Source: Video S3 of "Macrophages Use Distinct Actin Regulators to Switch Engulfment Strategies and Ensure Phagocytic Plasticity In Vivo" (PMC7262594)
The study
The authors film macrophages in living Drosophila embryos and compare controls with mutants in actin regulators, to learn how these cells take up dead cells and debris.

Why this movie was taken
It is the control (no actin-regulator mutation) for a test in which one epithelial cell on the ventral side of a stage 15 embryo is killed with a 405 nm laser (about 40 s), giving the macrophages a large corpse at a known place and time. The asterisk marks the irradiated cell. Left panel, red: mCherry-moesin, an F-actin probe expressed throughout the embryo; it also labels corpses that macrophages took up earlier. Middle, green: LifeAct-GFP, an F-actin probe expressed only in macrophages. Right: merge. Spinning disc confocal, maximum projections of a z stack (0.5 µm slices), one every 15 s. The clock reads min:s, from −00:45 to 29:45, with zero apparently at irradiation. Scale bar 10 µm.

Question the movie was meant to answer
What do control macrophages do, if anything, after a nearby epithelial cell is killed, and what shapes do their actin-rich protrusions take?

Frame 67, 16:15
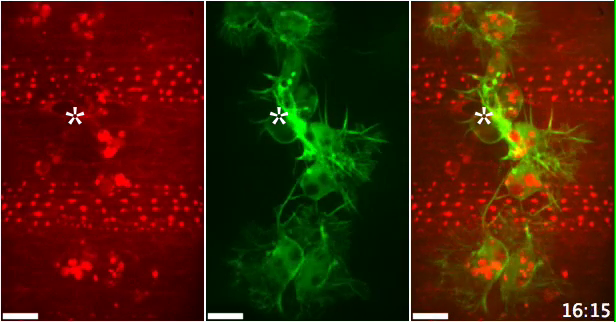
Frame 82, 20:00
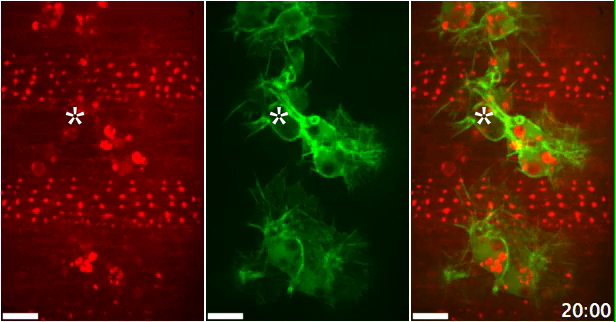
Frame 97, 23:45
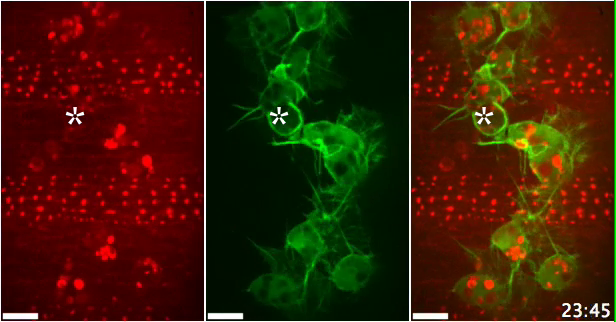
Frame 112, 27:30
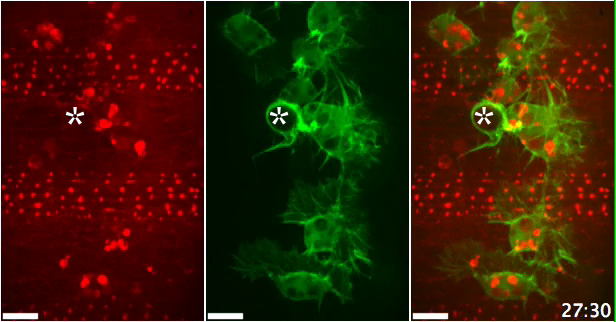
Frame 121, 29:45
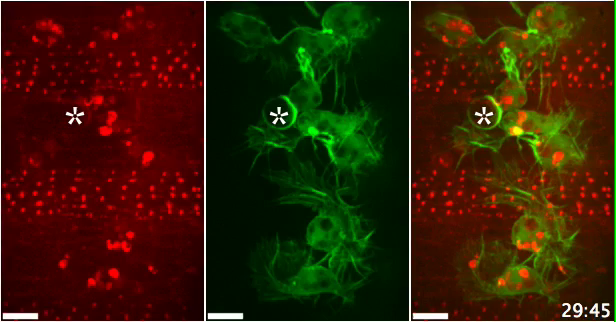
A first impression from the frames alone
The brightest actin sector shifts around the ring, then settles into a crescent. Seen: the brightest part of the rim lies beside the second macrophage at 24:30-25:15, spreads around most of the rim at 26:15-27:30, and by 28:45-29:45 sits on the side facing the probable first responder and the second macrophage while the rest thins. Inference: this could be a wave of polymerisation, repeated actin assembly on a sealed phagosome, or a change in which macrophage holds the corpse. Actin flashes on phagosomes are known in other macrophages, but a shift of this kind on one large corpse in an embryo deserves a kymograph.

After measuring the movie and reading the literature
Actin around an engulfed corpse becomes lopsided
In the last ninety seconds of one movie, the actin shell around a single swallowed dead cell brightens on the side facing the macrophages and fades on the far side, while the earlier brightness changes mostly track a neighbouring macrophage pressing against the shell.

The tests that would settle cause (unprojected z stack, differently coloured macrophages, an Arp2/3 or PIP3 reporter, a second large corpse) cannot be run on this material. What follows concerns one corpse in one control movie.

A killed epithelial cell ends up inside a round LifeAct-positive shell, touched by one macrophage at its upper right and another at its lower right. I tracked the shell's inner edge in frames 88-121, masked the asterisk and measured rim brightness by angle.

The reported shift is real only in part. At 24:30-26:00 the brightest sector is at the lower right, beside the second macrophage. At 26:15-27:30 it moves to the right and upper right, but the lower walls dim, so it does not spread over most of the rim. The centroid stays on the right throughout and there is no sustained rotation, although that test had no synthetic control and the asterisk hides much of the left wall until about 26:45.

Early changes look ordinary. The lower macrophage moves onto the shell, and right-side rim brightness follows the signal just outside with r = 0.98 over 14 frames. In a projection, overlap or contact gives this.

The ending differs. Over 7 frames (28:15-29:45) the right side rises from 161 to 231 and the left falls from 100 to 62 with mean rim brightness about constant, while outside signal falls slightly and a dark gap separates rim and neighbour. A fixed annulus agrees. Several measurements weaken this: the window was chosen after inspection, and adding two frames reduces both correlations (-0.48 and -0.05); the angular match between rim and outside signal climbs back to 0.85 by the last frame; and the upper macrophage's window also brightens, 74 to 88. The crescent is still growing when the movie stops.

Seen: a one-sided gain and an opposite loss. Untested: that a closed cup is losing actin at its far lip and keeping it at its base. This movie's earlier cup was also brighter on the macrophage side, and Fig. 2B stills show uneven rims, but at frame 94 the far wall was bright. A one-sided flash or holding by two macrophages remains possible.

None of four other movies has a comparable cup; one small scar-mutant cup also shows a drifting bright sector. The paper measures large cups but, where I looked, not their rim dynamics. Actin flashes with incomplete cages on macrophage phagosomes are published. This is at most one further in vivo instance of that kind.

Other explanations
1. Neighbour overlap alone, about 20%. Supported for 100-113 (r=0.98). For 115-121, temporal r=-0.93 and the dark gap argue against it, but the within-frame angular match (0.85 at frame 121) is for it, and overlap at another z cannot be excluded in a projection.
2. Travelling polymerisation wave, about 5%. No sustained rotation; the lag test had no synthetic rotating control and cannot see faster than 15 s or behind the asterisk.
3. Actin flash on a sealed phagosome, about 15%, may coexist. E goes 240 (111), 161 (115), 231 (121), but the first high is overlap-contaminated and the second is one-sided at constant mean.
4. Change of holding macrophage, about 20%, may coexist. The crescent spans about -45 to 75 deg, between both cells' contacts; one shared probe, so not assignable.
5. Focus, bleaching or scaling, about 3-5%. E and W change oppositely; the upper-cell window brightens but the bottom cell does not trend that way.

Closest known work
Nearest: PMC2920849 (passages opened): repeated actin flashes on Cryptococcus phagosomes, becoming waves or ruffles and incomplete cages, including with LifeAct; cites earlier Listeria and latex-bead reports. Same: partial, changing F-actin shell on a phagosome. Differs: cultured mammalian macrophages, pathogen, proven internalisation; it found flashes extremely rare on beads. What is left as new: one instance on a large host corpse in a fly embryo, one-sided gain with opposite loss over 90 s, closure unproven.
PMC12111861 (passages opened): review of self-organised actin waves in phagocytic cups; propagating, here none detected.
PMC7612538 (passages opened): Drosophila embryo efferocytosis reporter; passages returned contain no rim actin dynamics.
PMC8585483 and PMC3022777 (abstracts only): actin force generation in cups; different targets and organisms.

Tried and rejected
Simple circle fit: wrong radii and faulty asterisk mask; replaced by inner-edge tracking. Rotation-lag test: no sustained lag, but no synthetic positive control. Ownership by tracking cell bodies: inconclusive, upper-cell match scores as low as 0.65. Red channel: no usable corpse outline to show closure. mmc6, mmc8, mmc3: only small cups or 30 s sampling. Not runnable: mosaic colours, reporters, unprojected z stack.

